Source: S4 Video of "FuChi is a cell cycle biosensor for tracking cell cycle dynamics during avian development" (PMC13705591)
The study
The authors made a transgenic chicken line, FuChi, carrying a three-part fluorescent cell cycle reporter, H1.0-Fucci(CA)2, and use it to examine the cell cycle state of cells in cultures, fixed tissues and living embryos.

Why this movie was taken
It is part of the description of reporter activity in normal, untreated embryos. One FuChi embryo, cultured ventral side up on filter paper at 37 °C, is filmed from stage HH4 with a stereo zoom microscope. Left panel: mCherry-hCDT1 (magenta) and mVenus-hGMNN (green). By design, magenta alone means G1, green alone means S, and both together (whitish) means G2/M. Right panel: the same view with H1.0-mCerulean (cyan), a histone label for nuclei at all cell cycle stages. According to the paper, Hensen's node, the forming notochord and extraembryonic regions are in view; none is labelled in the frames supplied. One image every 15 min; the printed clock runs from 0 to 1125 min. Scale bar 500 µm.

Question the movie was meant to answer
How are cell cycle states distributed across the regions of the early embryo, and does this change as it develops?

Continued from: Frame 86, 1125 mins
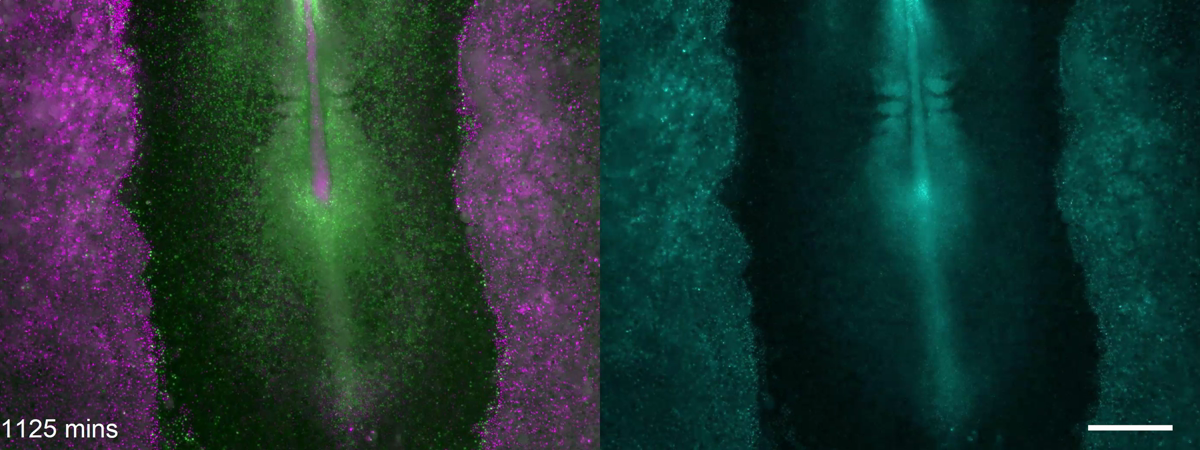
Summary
A gastrulating chick embryo must keep dividing while its tissues move and differentiate; the reporter reads cycle phase through the regulated destruction of CDT1 and geminin probes. After an early stretch (mostly 0–15 min) that recoiled by 150 min, probable mesoderm, perhaps with endoderm, spread forward beside Hensen's node. The streak narrowed to a sharp ridge (30–150 min), and the pellucid area kept narrowing until about 495 min without lengthening. From about 195 min the node lagged behind its anteriorly flowing flanks; it stopped by about 360–450 min and then turned back. By 495 min a nucleus-rich midline rod had appeared, and between 660 and 1125 min the node regressed about 620 µm, at 1.1–1.5 µm per minute, extending the notochord. The streak first shortened; later its posterior end also moved back, lengthening the axis. The node and notochord became CDT1-dominant by 660 min, consistent with G1, while the tissue around and behind them turned from mixed to geminin-rich. A crease seen by 915 min was joined by a second cleft by 1065, and probable somites by 1125 min.

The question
The movie answers this partly. Regional differences are clear from the start: extraembryonic bands are CDT1-rich, suggesting many G1 cells, while the embryo proper is richer in geminin, suggesting S phase (0, 195 min). Two changes follow. At the midline, the node and streak are mixed at 195, the rod still carries both probes at 495, and a CDT1-dominant notochord lies within geminin-rich tissue at 825 and 1125. In the bands, distinct geminin-positive nuclei inside fall from about 150 and 90 per mm² (195) to about 50 and 40 (660) and under 20 (1125), while the inner rim keeps about 200. There is no embryo-wide switch. Mixed signal cannot be assigned to G2/M because nuclei overlap in depth, and each frame's display appears separately scaled, so only regional contrasts and counts are safe across time. This is one embryo without cell tracking, so phase lengths and cycle exit remain unknown.

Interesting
1. The CDT1-rich zone reaches the node's rear edge and travels with it (660–1125 min). Cells may enter prolonged G1 within the node, before joining the notochord. In mouse the ventral node is largely quiescent, yet in chick the long-term resident cells of the posterior node are enriched in G2/M genes (PMC8812687), so a small cycling pool could hide here. I am confident of the pattern, less of the cause. Tracking single cells by light-sheet imaging, with EdU pulses and a CDK inhibitor marker such as p27, would separate long G1 from exit.

2. Geminin-rich cells gather around the retreating node (825–1125 min), possibly a progenitor pool for neural plate and mesoderm; other work finds a higher mitotic index in the anterior streak (PMC8260230). Here geminin relative to H1.0 is no higher than farther out, so crowding may explain the brightness. Confidence in fast cycling is low. Counting nuclei in optical sections, then staining SOX2, TBXT and phospho-histone H3, would test it.

3. The band interiors lose geminin-positive nuclei while their inner rim keeps them (495–1125 min). Edge cells may cycle more because of tension or a free margin; they could instead belong to another layer. I am fairly confident of the pattern, since CDT1 nuclei stay countable in the same areas, but not of the cause. Sectioning with EdU would identify the cells; local cuts or stretching would test tension.

